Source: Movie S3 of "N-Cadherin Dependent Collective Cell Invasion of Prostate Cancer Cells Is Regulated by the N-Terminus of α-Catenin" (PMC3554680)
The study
The authors film PC3 cells, a human line from a bone metastasis of prostate cancer, embedded in 3D Matrigel, a soft extracellular matrix gel. They ask what part cell-cell adhesion, cadherins and α-catenin play in how these cells migrate. PC3 cells do not express α-catenin.

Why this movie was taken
Many cell-cell adhesion proteins, including cadherins, need calcium. Here EDTA, which chelates calcium, was added at a final concentration of 1.4 mM to parental PC3 cells forming an elongated multicellular cluster in Matrigel. The exact moment of addition relative to the first frame is not stated. Single panel, greyscale, apparently transmitted light (the mode is not stated); no fluorescent marker is described. The printed clock is hour:min and runs from 00:00 to 00:30 over 31 frames, so about 1 min per frame. Scale bar 10 µm.

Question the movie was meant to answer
Does chelating calcium change the contacts between neighbouring PC3 cells in 3D Matrigel, or the shape of the cells, and if so, when and where?

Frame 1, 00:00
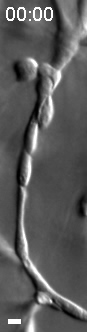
PC3 cells are joined end to end in a multicellular strand through Matrigel, a laminin-rich gel that they grip mainly through integrins. In epithelial cells generally, calcium stiffens the cadherin ectodomains so they can bind those of a neighbour, while β-catenin and α-catenin connect the cadherin tails to actin. α-Catenin is undetectable in PC3 cells in other work too (PMC3864842), so any cadherin contact here should be poorly anchored to the cytoskeleton, and it is an open question how much these cells depend on calcium to stay together and stay stretched. EDTA tests this by removing calcium, but it also binds magnesium, which integrins need, and laminin itself needs calcium to assemble into a network (PMC11260871). Loss of matrix grip could therefore change cell shape too.

At this point the strand is continuous. In its upper half, spindle-shaped cells roughly 25 µm long meet at narrow, pinched contacts, and near the top several overlap in a thicker knot. Further down, one cell is drawn out into a thin cord more than 50 µm long. Its tapered end meets the next cell at a bend, beside a small oval profile, and this lower cell curves on past a small, compact cell lying against it. There are probably side links as well: the pointed end of another cell, out of focus, reaches the strand at the bend, and the compact cell sends a process to a blurred cell beyond. This elongation suggests cells under tension, held by neighbours, matrix or both. One rounded cell lies beside the knot, so rounding there cannot be credited to EDTA. No gaps between neighbours are evident.

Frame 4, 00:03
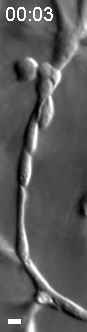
The strand holds together and is almost static through these three minutes, with one small change where the cord cell meets the lower cell at the bend. The margin ran almost unbroken across this site, but by 00:03 it has a small notch, and the oval profile beside it looks shorter and more pinched. This may be a contact starting to narrow as calcium-dependent adhesion weakens under tension. It is clear only in the latest frame, however, so an ordinary small membrane movement or a focus shift is equally possible.

Elsewhere the spindle cells keep their length and pinched contacts, the knot and lower cells hold their shape, and the side cell's tip still reaches the bend. Nothing here shows that calcium has fallen: EDTA may still be diffusing into the gel, or may not have been added yet. Either way, the minutes so far serve as a short record of how steady these contacts are.

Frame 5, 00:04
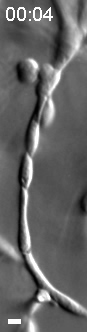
The strand changes more in this one minute than in the three before it, most strongly at the bend. The cord cell and the lower cell remain joined there, but their contact is reorganising. The cord cell's tapered end and the small oval profile have given way to a blunter end that meets the lower cell across a short, steeper seam, a few micrometres further up the strand. Its tip has probably drawn back, reducing the overlap, as would happen if weakened adhesion let cortical tension shorten the contact. Retraction of the tip from the matrix would look similar.

The cord cell's other contact also moves, by about 2 µm down the strand, and the spindle cell above lengthens slightly, from about 25 to 26–27 µm. The cord cell is therefore shortening from both ends without letting go.

Background brightness, focus and the position of the cells all jump in the same minute, which would fit fluid being added to the dish. EDTA was probably added here, although the movie does not mark it, and part of the new outlines may be optical. The pinched contacts remain and no gap has opened, so any response is so far a sliding and shortening, with no general rounding or breakup.

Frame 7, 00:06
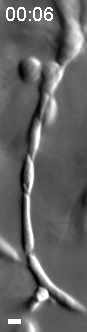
The long cord cell keeps shortening between its two neighbours without letting go of either. Its upper junction, with the spindle cell above, moves roughly 4 µm further down the strand over 00:05 and 00:06, while its blunt lower end stays almost fixed at the bend. The spindle cell lengthens by about 4 µm, to roughly 31 µm, so the junction is still carrying load: one cell contracts and draws out the other. Actomyosin tension probably drives this, though a loosened matrix grip could let the same tension shorten the cord.

At the bend, the lower cell now has a distinct shoulder beside a deeper notch. The contact there is probably narrowing further, but no clear gap has opened.

Side links around the strand give way first. The side cell's pointed end, which reached the bend at the start, now stands a few micrometres clear of the strand. The compact cell loses a short strut to the underside of the lower cell, and its process now ends short of the blurred cell that it had reached. The lower cell tapers to a finer far end. All of this suggests ends withdrawing from neighbours or matrix, though focus is drifting there. Near the top, the large cell bulges more. These responses are still partial, with most cells elongated.

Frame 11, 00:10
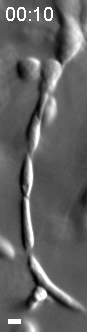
The contact at the bend is thinning into a neck, so the two cells now seem to be separating progressively. The lower cell loses its broad shoulder and tapers toward the boundary, while the cord cell's end stays blunt and a faint bridge remains between them by 00:10. Weakened adhesion under continuing tension would explain this. The cord cell also keeps shortening: its upper junction moves about another 2–3 µm downward, more slowly than before, and the spindle cell stretches with it to about 34 µm, so that contact still bears load. At the spindle cell's other end, the fine tail of the cell below the knot, which lies along the spindle's tip, becomes thinner, so this contact may be weakening too.

The side cell, already clear of the bend, withdraws its pointed end by a further 4 µm or so and becomes blunter. Its ending had reached the strand earlier, so lost contact, loosened matrix grip as integrins lose divalent cations, or both could let it retract, and focus could contribute.

In the knot, one cell becomes more domed as the strip beside it, leading to the large upper cell, thins. Contact loss and contraction remain uneven, and most strand cells are still elongated.

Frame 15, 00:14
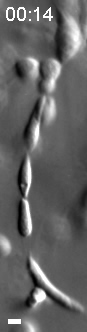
The contact at the bend has failed. The cord cell separates from the lower cell by about 00:11, then draws its blunt end back roughly 10 µm, at about 3 µm per minute at first and slower by 00:14, leaving a gap of about 15 µm. A retraction lasting minutes looks like contraction against viscous drag more than an elastic snap. As the cell shortens from about 39 to 28 µm it becomes thicker and club-shaped, as expected if cortical contraction redistributes its volume. Its upper junction now stays nearly still: with the lower anchor gone, contraction brings in the free end instead of stretching the spindle cell. Faint lines crossing the gap may be retraction fibres or tracks in the matrix.

The lower cell's tip scarcely recoils, so that cell probably still grips the matrix. The side cell rounds further; because its tip had earlier reached the bend, its rounding does not separate lost neighbours from lost matrix grip.

The spindle cell's upper contact is opening too. The tail that ran along its tip draws back toward the cell below the knot, leaving only a faint link by 00:14. In the knot, the smooth strip along its side disappears and two rounded bodies emerge, with a deepening cleft between them and a sharper break from the cells below. Contact loss is therefore spreading, though unevenly: the cord cell's upper junction still holds.

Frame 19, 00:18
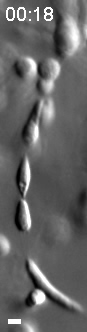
Contact loss is spreading to other boundaries as the cells round up. The large upper cell, whose pointed end reached the knot at 00:14, gradually draws that end in and by 00:18 is blunt and apparently separate. Lower down, the cell below the knot rounds its lower body, and the last faint link to the spindle cell's tip is lost by about 00:16, so that contact has opened. The same cell keeps a thin process pointing up at the knot, but the process draws back about 2 µm and a narrow gap now separates it from the knot. The knot's two cells are more spherical with a sharper boundary, but still touch.

The freed cord cell now recoils slowly, shortening from about 28 to 24 µm and becoming pear-shaped. With the lower cell's tip also slightly blunter, the gap widens to about 21 µm. The cord cell's narrow upper contact still holds.

The compact cell beside the lower cell withdraws the rest of its process and becomes nearly spherical. It had already come away from the cell that this process reached, so its rounding follows a lost link and may also reflect weakened matrix grip. The lower cell stays elongated after losing its own neighbour, so cells differ in how strongly they remain anchored.

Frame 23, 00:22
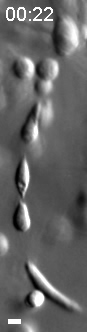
The response is slowing: over these four minutes the cells mostly finish rounding, and existing gaps widen while no further contact clearly breaks. The freed cord cell shortens only another 1–2 µm and broadens at its base, so its cortex is probably nearing mechanical balance. Its lower end has stopped, and the shortening now comes from the upper end, which pulls its contact with the spindle cell out into a very fine neck that is not clearly severed. The spindle cell stays pointed at both ends despite the gap above it, so it probably retains some matrix grip, but it has eased back by about 1 µm, as a stretched cell would when less load reaches it.

The lower cell now retracts slightly from both ends, with its far tip becoming blunter and the gap widening to roughly 24 µm. It remains long and curved, so loss of its neighbour has not been enough to make it round. The compact cell loses the last trace of its process.

Higher up, the large cell's end becomes smoothly rounded, leaving clearer separation from the knot. The process of the cell below the knot draws back a little further from it. The knot's lower cell also rounds, yet it still appears to touch its partner: rounding does not immediately abolish contact.

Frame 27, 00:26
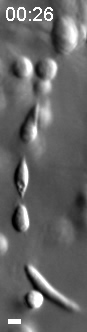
The cord cell's last contact, with the spindle cell above, now gives way, leaving it without a visible neighbour. The neck, already very fine, fades until about 00:24, and by 00:26 the tips are separated by roughly 5 µm, though a faint thread could remain. The cord cell's lower end stays put while its pointed upper end draws in, so it shortens from about 23 to 21 µm and turns from a pear into an oval. This recoil is much smaller than the one at the bend, probably because the cell had already released most of its tension.

The spindle cell shortens by less than 1 µm and stays pointed at both ends. It had already relaxed by about 2 µm while the neck was thinning, so the thread probably carried little load by the time it failed. Residual matrix grip or internal stiffness now seems to hold its shape.

The lower cell's upper tip retracts another 2 µm or so, but the cell stays long. Below the knot, the rounded cell's process thins and withdraws by another 1–2 µm, widening its gap from the knot. The knot's two cells still touch, so contact loss remains incomplete.

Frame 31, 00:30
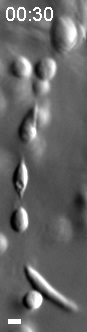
The strand ends the movie as separated or barely touching cells, with only slow relaxation left. The cord cell draws in its upper end by another 1–2 µm, going from about 21 to 19–20 µm while its lower end stays put. The gap to the spindle cell widens to roughly 7 µm, confirming that this contact has failed. Faint wisps in the gap may be retraction fibres. The spindle cell keeps both points but shortens by another 1–2 µm. It is now about 27 µm long, having been stretched to over 30 µm, and so is close to its starting 25 µm: much of the stretch imposed by its neighbour has been recovered. The lower cell stays long and curved, so some cells still hold their shape without neighbours, probably through residual matrix grip or a stiff cytoskeleton. The knot's two cells still touch.

Over 30 minutes contacts fail one by one, first clearly at the bend, with rounding following unevenly. This fits contacts that need calcium even without α-catenin, but touching alone does not prove adhesion persists in the knot. An untreated PC3 strand in the study's own control film stays joined and extends over 7 hours, so spontaneous breakup is unlikely. Without restoring calcium, though, weakened integrin grip or a loosened laminin network, which also depends on calcium (PMC11260871), cannot be excluded as contributors.

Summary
PC3 cells form a strand of stretched cells whose end-to-end contacts carry tension, even though the line lacks the α-catenin that normally couples cadherins to actin. The strand is almost static until 00:03. At 00:04 background brightness, focus and cell positions jump together, so EDTA was probably added then, and the cells respond at once. From 00:04 to 00:10 the cord cell shortens and draws the spindle cell above it from about 25 to over 30 µm, while the contact at the bend narrows into a neck and nearby side links withdraw by 00:06. The bend contact parts by about 00:11, and the cord cell's freed end retracts some 10 µm by 00:14, at about 3 µm per minute and then slower. The spindle cell's upper contact opens between about 00:10 and 00:16, and by 00:18 the large upper cell and the cell below the knot have both come away from the knot. The response then slows. The cord cell's last contact thins to a thread and gives way at about 00:24–00:26. The cord cell goes from roughly 50 to 20 µm long and becomes oval, probably as cortical actomyosin contracts once its anchors are lost. At 00:30 the spindle and lower cells remain elongated and the knot's two cells still touch.

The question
Largely yes. Cell contacts and shape clearly change in EDTA. The frames at 00:00 and 00:04 show a connected strand. At 00:14 a gap separates the cord cell from the lower cell, at 00:22 gaps lie at both ends of the cell below the knot, and at 00:30 the cord cell stands alone. Change begins at the bend and its side links, then appears along the spindle cells and at the knot, with rounding uneven. If EDTA went in between 00:03 and 00:04, the first end-to-end contact failed about 7 minutes later. An untreated PC3 strand in the companion Movie S2 stays joined over 7 hours, which makes spontaneous breakup unlikely, though it is a thicker strand filmed at longer intervals. This fits calcium-dependent contacts without α-catenin. The movie does not identify cadherins, and weakened integrin grip or a loosened laminin network, which needs calcium to assemble (PMC11260871), could contribute. Without calcium restoration or a marked addition time, cause and latency remain uncertain.

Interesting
First, contacts differ in endurance: the cord cell's upper contact outlasts its lower one by about 13–15 minutes, and the knot pair still touches at 00:30. I am confident of the difference, but not its cause, which could be local tension, cadherin amount or calcium-independent adhesion. Imaging tagged cadherin during EDTA treatment, then pulling pairs with micropipettes, would separate these.

Second, the lower cell stays long and curved after losing its neighbour, while the compact cell beside it becomes a sphere after its process comes away from another cell. Matrix grip probably varies between cells, or microtubules hold some in shape; confidence is moderate. Tracking beads in the gel, blocking integrin β1, adding nocodazole, and chelating calcium while keeping magnesium would help.

Third, the cord cell stretches its neighbour before the bend breaks, and the spindle cell later eases back to about 27 µm as the contact between them thins and fails. Load transmission without α-catenin is fairly well supported by this stretch and recovery, although its molecular link is unknown. Blebbistatin, laser cutting of contacts, and re-expressing α-catenin would test it.

